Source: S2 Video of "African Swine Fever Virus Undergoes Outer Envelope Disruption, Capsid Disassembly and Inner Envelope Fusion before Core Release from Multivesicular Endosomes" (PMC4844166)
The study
The authors examine how purified extracellular ASFV, a large multilayered DNA virus of pigs, gets into host cells and where it goes after uptake, using fluorescence and electron microscopy, flow cytometry and inhibitors.

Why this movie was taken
It is part of the live imaging of incoming virus in cells carrying a tagged endocytic marker. COS-1 cells (African green monkey kidney line) were transfected to transiently express Rab5-GFP (green), a marker of early endosomes. They were infected with ASFV particles labelled with the lipophilic dye DiD (red); in the live-imaging protocol, virus was adsorbed for 30 min at 4°C before imaging. Single panel, widefield time-lapse fluorescence, recorded at 10–20 min post-infection. The printed clock runs from 0 to about 5 min 37 s over 39 frames (about 9 s apart if evenly spaced). A blue arrowhead points out a virus particle chosen by the authors. Scale bar 5 µm.

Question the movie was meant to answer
Where is the marked virus particle relative to the Rab5-GFP signal, and how do the two behave over time?

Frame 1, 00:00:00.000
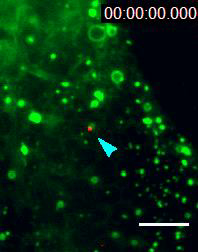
This COS-1 cell is sorting what it has swallowed through early endosomes, and the question is whether an incoming ASFV particle has joined them. Rab5 is a small GTPase that, when GTP-bound, sits on early endosome membranes and recruits tethering factors and a PI3-kinase, so that incoming vesicles fuse with one another. As endosomes mature, Rab5 typically gives way to Rab7 and the lumen acidifies, which is the route many viruses use to reach the conditions for uncoating. DiD marks viral lipid, so it reports the particle's membranes rather than its genome.

Here Rab5-GFP labels many small endosomes, crowded near the cell edge, plus larger vesicles whose membrane resolves as a ring around an unlabelled lumen, the biggest about 1.7 µm across. Such swollen endosomes are common when Rab5 is overexpressed, so their size may not be normal. The haze deeper in the cell is probably cytosolic Rab5 and out-of-focus membrane.

The marked virus lies well inside the cell outline, touching a faint Rab5-positive spot rather than any large endosome. It could be within that small endosome, docked beside it, or still on the plasma membrane above; widefield contact in one frame cannot decide. Sustained movement together would favour a real association.

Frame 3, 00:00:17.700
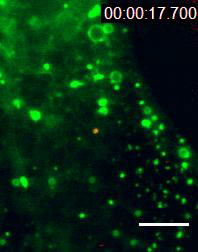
The marked ASFV particle now looks as if it shares a compartment with Rab5. At the start its DiD signal sat about 0.4 µm from the faint Rab5-positive spot; by 9 s the two largely overlap, and at 17.7 s they coincide, with no separate Rab5 spot left beside the virus. The particle has shifted only about 0.6 µm, too little to call transport. The virus-carrying vesicle may have acquired Rab5 or fused with the neighbouring endosome, but the initial offset could also come from movement between exposures of the two channels. Widefield overlap still cannot prove enclosure.

Nearby, two bright endosomes stretch into what looks like one body at 9 s, then resolve as two again, so they probably stayed tethered without fully fusing. Several inner endosomes have relocated by micrometres, probably along microtubules, while many near the cell edge barely moved. The virus behaves more like that slow population.

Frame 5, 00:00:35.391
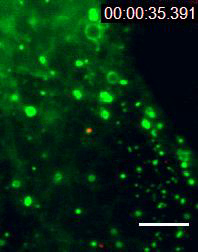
The marked ASFV particle keeps a Rab5 signal as it moves, which strengthens the case that the two share a vesicle. It shifts about 0.6 µm by 26.6 s, then hardly moves, and no Rab5 spot is left where it had been. Its Rab5 contribution looks weaker relative to DiD than at 17.7 s, though; with so faint a spot, slight defocus or channel lag could explain this as well as Rab5 loss. At 26.6 s small Rab5-positive endosomes appear within about 1-2 µm of the virus and are gone by 35.4 s, with no sign that they captured it.

The bright endosome pair I called tethered has separated, so that attachment was short-lived. The upper member now forms a bilobed body, probably after docking with an endosome that came about 2 µm from deeper in the cell. Elsewhere another tightly apposed pair split, one moving nearly 2 µm in 9 s and then pausing, consistent with intermittent motor-driven runs.

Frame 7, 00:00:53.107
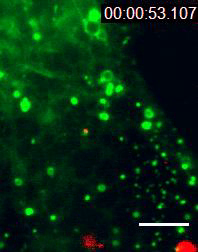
The marked ASFV particle and its Rab5 partner no longer behave as one fixed object, so I should soften my last note: a shared vesicle is not yet established. At 44 s DiD stands nearly alone with a Rab5 spot about 0.5 µm away; by 53 s they partly overlap again, with Rab5 now on the opposite side. The virus itself moves only about 0.3 µm per step. It may be touching a separate small endosome, or a jiggling vesicle may look split because the channels were exposed in turn.

Larger endosomes are remodelling. A roughly 1 µm tubule on the biggest ring, the kind that often carries recycling cargo, is gone by 44 s, and a fainter vesicle then abuts the ring. The smaller ring gathers bright endosomes closely around it, probably by tethering; fusion is not evident.

The large DiD masses arriving are far bigger than a virion of roughly 0.2 µm, so probably aggregates drifting in the medium.

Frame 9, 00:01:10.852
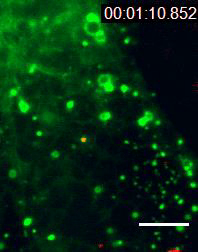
The marked ASFV particle and its Rab5 signal have come back together and now travel as one, which tips the balance back toward a shared vesicle. The virus moves about 0.7 µm by 62 s, then only 0.2 µm more. Rab5 peeks out slightly on one side at 62 s, and by 71 s the two coincide, with no Rab5 left behind. The earlier splitting therefore looks more like channel lag or a brief wobble than a true parting, though docking to a small endosome is still possible.

Rab5 endosomes elsewhere are meeting and probably fusing. A small endosome is joined to a larger neighbour by a thin Rab5-positive bridge at 62 s. By 71 s it is gone, leaving the larger one slightly elongated, which suggests fusion, though it could have left focus. The smaller ring now has a bright endosome pressed against it, and a pair near the cell edge has closed its gap; both show contact only.

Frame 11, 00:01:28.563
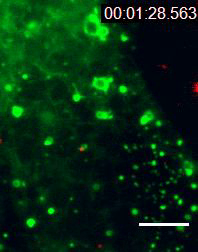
The marked ASFV particle and its Rab5 partner made their largest joint move so far, which supports a physical link between them without proving that the virus is enclosed. They come partly apart at 79.7 s, then both relocate in the same direction, the virus by about 1.1 µm and the Rab5 spot by about 0.8 µm in 9 s. The Rab5 spot switches sides but stays only 0.3-0.4 µm away and partly overlapping. A tethered pair turning as it travels, or one moving vesicle imaged one channel after the other, would look like this. One short step does not show motor transport.

Meanwhile the bright endosome pressed against the smaller ring seems to spread along it: an angular membrane with pulled-out corners, one of them a lobe, now surrounds a single lumen. This could be fusion under way or an endosome flattened against the ring, and one frame cannot tell. Another endosome moves about 1 µm, partly returns, and shows two thin Rab5-positive tubules, the longer about 1.3 µm. Microtubule motors could be drawing out both shapes; such tubules often carry recycling cargo.

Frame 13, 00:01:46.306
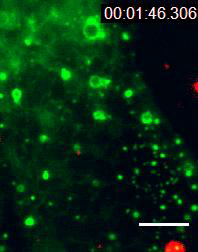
The marked ASFV particle and its Rab5 partner go through another cycle of meeting and parting without losing each other, so they act more like a loosely attached pair than two signals evenly mixed in one vesicle. They nearly coincide at 97 s, then lie about 0.6 µm apart at 106 s. The virus moved only about 0.4 µm in that step, so channel lag could explain this gap only if the motion was jerky. A virus at one side of a larger vesicle would also fit. The DiD has meanwhile fallen to about half its 71 s level while Rab5 has not, so the changing balance of the two probably reflects dye bleaching rather than Rab5 gain; the virus leaving focus or dye spreading would also lower DiD.

The tubulated endosome has probably travelled about 2 µm in 9 s in the direction of its longer tubule, then slowed, and its tubules are gone; motors pulling the tubule could have drawn the body after it. Near the edge, a bilobed endosome has rounded around one lumen, suggesting completed fusion. The smaller ring has rounded too, but its bright neighbour stands out again as a side lobe, so the two are still docked rather than merged.

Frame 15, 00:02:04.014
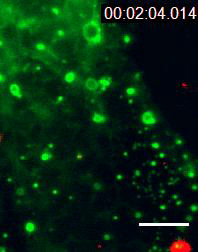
The marked ASFV particle and its Rab5 signal have come back together and now stay that way: they lie within 0.1 µm at both 115 s and 124 s, while the virus moves only about 0.3-0.4 µm per step. No separate Rab5 spot remains beside it, so the 106 s gap was not a lasting departure. A shared vesicle regains favour, though a small endosome docked to the virus would look the same in widefield.

Around the virus, endosomes keep docking with different outcomes. Near the cell edge, an endosome and its small neighbour join into an elongated body, then appear as one larger ring with a thickened side, which suggests fusion. The smaller ring does the opposite: its bright side lobe now stands apart from a round, dimmer membrane, so that contact was probably tethering. Deeper in the cell, two endosomes close to within about 1 µm and then overlap. A thin, roughly 1.7 µm Rab5-positive tubule appears at 115 s; 9 s later a compact endosome with a faint tail lies on the same line, consistent with retraction after brief motor-driven stretching.

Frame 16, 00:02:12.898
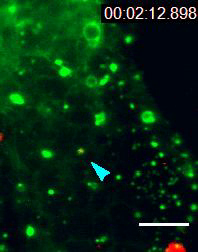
The marked ASFV particle and its Rab5 signal now move together without separating: they coincide for a third consecutive frame while the virus shifts about 0.5 µm, and no Rab5 spot stays behind. This favours a shared vesicle or a firmly attached endosome over chance overlap. The virus has still not joined any of the large endosomes, and widefield cannot show whether membrane encloses it.

The nearest bright endosome, about 3 µm away, had small Rab5-positive neighbours at 124 s and is now one smooth oval without them. Fusion is plausible, though they may have left focus.

The biggest ring's thickened side now resolves as a smaller vesicle pressed against it, with a membrane still between the two, so they look docked rather than fused. The endosome near the edge keeps a single open lumen, which supports the fusion I suggested. Beside the smaller ring, the bright cluster is now an elongated body, with a separate endosome about 1.6 µm away that either split off or arrived from nearby.

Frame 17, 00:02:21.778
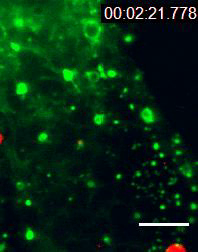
The marked ASFV particle and its Rab5 partner make another joint move, with part of the Rab5 trailing: the virus shifts about 0.8 µm, most Rab5 moves with it, and a dimmer extension reaches back about 0.4-0.5 µm toward where it had been. A virus at one end of a stretched vesicle, a docked endosome being towed, or channel lag during movement would all look like this. Exact coincidence has ended, but not the association.

Two larger endosomes on the inner side of the virus move about 1.1 and 1.7 µm in broadly the same direction, while others stay put, so this is not whole-field drift; probably they follow similarly oriented microtubules.

Deeper in, a tethered pair is now one angular body with a thin tubule of about 1.2 µm; fusion or close overlap could both give this, with motor pulling on the membrane. Beside the smaller ring, the elongated body and the separate endosome are linked again. The biggest ring's docked vesicle no longer resolves; fusion or defocus could explain that.

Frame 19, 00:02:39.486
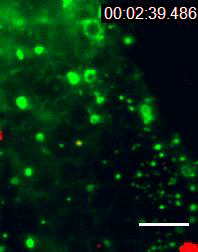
The marked ASFV particle and its Rab5 partner have closed up again. The Rab5 extension that trailed at 141.8 s is gone by 150.7 s, and the two coincide at 150.7 and 159.5 s, while the virus moves only about 0.2-0.3 µm per step. A stretched vesicle recoiling, a towed endosome catching up, or channel lag ending as the particle slows would all fit, so enclosure remains unproven.

The smaller ring probably took in at least one docked neighbour. The elongated body and round endosome beside it are gone at 150.7 s, when a bright cap sits on the ring, and by 159.5 s brighter membrane surrounds more of its lumen, as expected if delivered Rab5 membrane spreads after fusion. One neighbour could instead have moved off.

The angular endosome's tubule lengthens to roughly 1.9 µm, then vanishes as the body rounds up; retraction, scission and defocus all fit. A small endosome lies about 2 µm from that body at 150.7 s, so the earlier tethered pair may have parted rather than fused. Another endosome probably jumps about 2.7 µm in 9 s, then nearly stops, typical of a motor-driven run.

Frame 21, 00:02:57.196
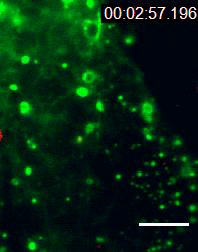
The marked ASFV particle and its Rab5 partner stay together while a larger Rab5 endosome draws nearer. Rab5 sits slightly to one side at 168 s, then overlaps DiD again at 177 s, although the virus moves only 0.3-0.4 µm per step. The Rab5 signal on the virus is now about half again as strong as in the first 35 s, which could mean that its endosome has gained Rab5 or simply sits closer to focus. The approaching endosome closes from about 2.9 to 1.5 µm, mostly by its own movement; they do not touch, so this may be chance.

The smaller ring probably finishes blending in a neighbour: its bright side, still a lobe at 168 s, gives way to an evenly labelled membrane around one lumen. The bright endosome beside it does not fuse but moves about 1.5 µm around it in 9 s.

The biggest ring stretches along a straight Rab5-positive tubule. By 177 s one wall looks continuous with it, as if a microtubule motor were pulling membrane out, though a separate tubule passing alongside would look similar.

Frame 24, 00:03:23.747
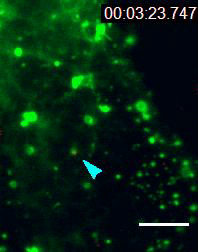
The marked ASFV particle and its Rab5 partner now make a short directed excursion together, which strengthens the case for a physical link. After barely moving by 186 s, the virus takes two steps of about 0.65 µm in broadly the same direction. Faint Rab5 trails on one side, overlapping the DiD throughout. A virus toward one end of a small endosome fits, but a towed endosome or channel lag still does too; transport along the cytoskeleton is possible. The endosome that had approached retreats to about 3.5 µm from the virus, so that encounter led to no visible fusion.

Other endosomes are clustering. Deeper in the cell, a smaller endosome docks onto a large one by 195 s and another touches by 204 s, with fusion unresolved. The bright neighbour of the smaller ring, which I said did not fuse, gains a Rab5 bridge to it, and the ring then becomes angular: docking, perhaps early fusion. On the biggest ring, the tubule gives way to a bright compact body against the wall, either retracted membrane or an arriving endosome.

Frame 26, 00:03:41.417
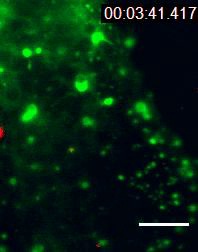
The marked ASFV particle and its Rab5 signal slow down and stay tightly together. After the short excursion, the virus shifts only about 0.4 µm in 18 s. DiD and Rab5 coincide at 212.6 and 221 s, with no Rab5 left trailing. That favours a shared vesicle or a firm attachment, but enclosure remains unproven. DiD is now only about a third as strong as at the start. Dye bleaching probably accounts for much of this, since Rab5 on the particle is still about as strong as at the start. The larger endosome it met earlier stays over 3 µm away.

Deeper in the cell, the large endosome and its docked neighbour lose the notch between them and become one smooth body about 2 µm long. This could be fusion or tight docking: the Rab5 signal is saturated there, so a remaining membrane would be hidden. The smaller ring's bright neighbour now forms a cup around the ring's open side, consistent with fusion or overlap. The biggest ring no longer shows its lumen. Its bright compact body has rounded and extends a tapered tubule of about 1 µm toward the cell edge, probably pulled by a motor.

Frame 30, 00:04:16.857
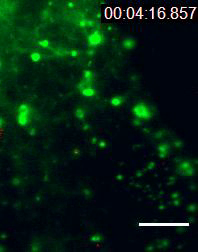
The marked ASFV particle and its Rab5 signal remain together through a slow phase, moving only about 0.1-0.4 µm per step, within about 0.06 µm of each other and with no Rab5 spot split off. This is hard to explain by chance overlap and fits one small compartment or a firmly attached pair. Both signals drop from 248 s while endosomes at the cell edge blur as well, so focus drift is more likely than loss of Rab5. Small Rab5 endosomes come to about 2 µm away without touching it.

Elsewhere, joined endosomes partly come apart. The deep smooth body resolves into two lobes by 257 s, so its members were more likely docked than fused. The smaller ring stretches away from its bright cup, leaving a dim body between bright ends, which favours tethering or incomplete mixing; meanwhile a small endosome docks at its side by 248 s.

The bright body at the biggest ring extends a second protrusion at 230 s, then rounds up as a separate spot appears below it, consistent with tubule scission, although the spot could have arrived independently.

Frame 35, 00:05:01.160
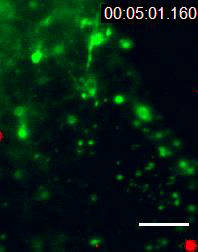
The marked ASFV particle and its Rab5 partner stay nearly stationary, shifting only about 0.2-0.4 µm per step, but both signals are now very dim. From 266 s the DiD is barely above the level of endosomes without virus, so the track rests mostly on the faint Rab5 spot. Focus drift on top of dye bleaching is the likeliest cause; virus release is not shown. A brighter small Rab5 endosome approaches, about 1.1 µm away at 283 s and 0.8 µm at 301 s, without touching it.

Deeper in the cell, two bright endosomes probably fuse in a clear sequence: 1.6 µm apart, they are joined by a thin Rab5-positive bridge at 265 s, press together by 274 s, and form one rounded body from 283 s onward. The deep two-lobed endosome instead parts to about 2.1 µm, supporting docking, though a faint link remains.

The smaller ring is drawn into a fan with thin tubules, probably by motors pulling at several points. Its upper end looks like a separate rod at 292 s; by 301 s a tubule of about 2 µm from the bright body at the biggest ring occupies that line. The rod may have transferred to that endosome, or a new tubule may have grown there.

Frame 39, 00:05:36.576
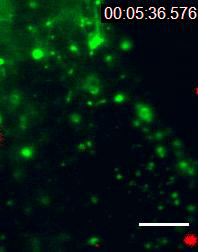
The marked ASFV particle now joins a second Rab5 endosome, the clearest encounter of its track. The small endosome that sat 0.8 µm away at 301 s already partly overlaps the DiD at 310 s, with centres 0.2 µm apart, and nearly coincides with it at 319 s. The virus's own faint Rab5 spot no longer resolves, as docking or fusion between early endosomes would predict. DiD regains its 239 s strength at 310 s, so the dimming since then was mostly defocus rather than virus release. By 328 and 337 s DiD is again no stronger than in endosomes without virus, so the final position rests on the endosome alone. The movie thus supports association with a small, mobile early endosome, but not proof of enclosure.

The deep two-lobed endosome is pulled apart, from 2.1 to about 5.5 µm. Its link stretches until 319 s, then leaves a faint piece between the lobes, consistent with opposing motors and tubule scission.

The biggest ring's body loses its long tubule by 310 s, leaving a short stub, so mostly retraction is likely. The smaller ring's fan collapses into a rounder, dimmer body, as if tension were released.

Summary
Rab5 organizes early endosomes, where incoming cargo is held while vesicles tether, fuse and are reshaped. In this COS-1 cell, small endosomes near the edge stayed fairly local, while many deeper ones made micrometre-scale jumps, probably along microtubules. Large endosomes docked repeatedly. Some contacts probably ended in fusion (an edge endosome by about 124 s; two deep ones at 265–283 s). Others reversed: a deep pair that looked like one body at 221 s showed two lobes by 257 s and ended 5.5 µm apart. Tubules extended and disappeared within tens of seconds.

The marked ASFV particle began about 0.4 µm from a faint Rab5 spot and overlapped it by 9–18 s. Until 106 s the two repeatedly parted by up to about 0.6 µm and rejoined; from 115 to 257 s they stayed within about 0.2 µm. The virus travelled slowly, at most about 3 µm from its start and about 2 µm from it at 319 s, with joint moves near 89, 133–142 and 195–204 s. After a dim phase from 248 s, it met a second small Rab5 endosome at 310–319 s. It joined none of the large endosomes.

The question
The movie answers the question partly. The marked ASFV particle stays with a small Rab5 signal for most of the recording: a Rab5 peak lies within 0.3 µm of it in 88% of frames up to 283 s, against about 2–5% for displaced or time-shuffled positions, so chance overlap is unlikely. The best evidence is their close coincidence from 115 to 257 s through several joint moves. The offsets at 44, 80, 89 and 106 s, and the DiD signal near background from 266 to 301 s, weaken the case for one unchanging compartment. At 310–319 s a second Rab5 endosome overlaps the virus; DiD at 328–337 s is too weak to say whether it stays there. Widefield imaging, possible channel lag and a single tracked particle leave enclosure unproven. Neither the moment of uptake nor Rab5 loss through maturation is shown.

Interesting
1. The association tightens: gaps of 0.3–0.6 µm recur up to 106 s, then stay at or below about 0.2 µm to 257 s, while Rab5 on the virus rises about 1.5-fold by 133–186 s. The gaps do not follow step size: the largest, at 44 and 106 s, came after steps of only 0.3–0.4 µm. A loosely docked pair may have become one compartment. Confidence is low to moderate, because focus and channel lag could contribute; simultaneous two-channel imaging and correlative electron microscopy would test it.

2. DiD on the virus falls to about a third by 195–239 s while Rab5 does not fall below its starting level. Labelled particles in another movie of this study fade to about 45% over about 200 s, so bleaching probably explains much of it, and the brief recovery at 310 s points to defocus as well. It should not be read as virus disassembly. A second small DiD spot near the lower border hardly moves, has no Rab5 at 0 s, and has an endosome within about 0.4–1 µm from 248 s onward. It may be a surface-bound particle or debris; capsid staining before and after permeabilization would distinguish them.

3. Close endosome contact often did not lead to complete fusion, and the deep pair was pulled apart. Motor tension may compete with fusion, and Rab5 overexpression may exaggerate tethering. I am fairly confident of the separation, less so of its cause. Content-mixing assays, nocodazole or dynein inhibition, and endogenously tagged Rab5 would test this.

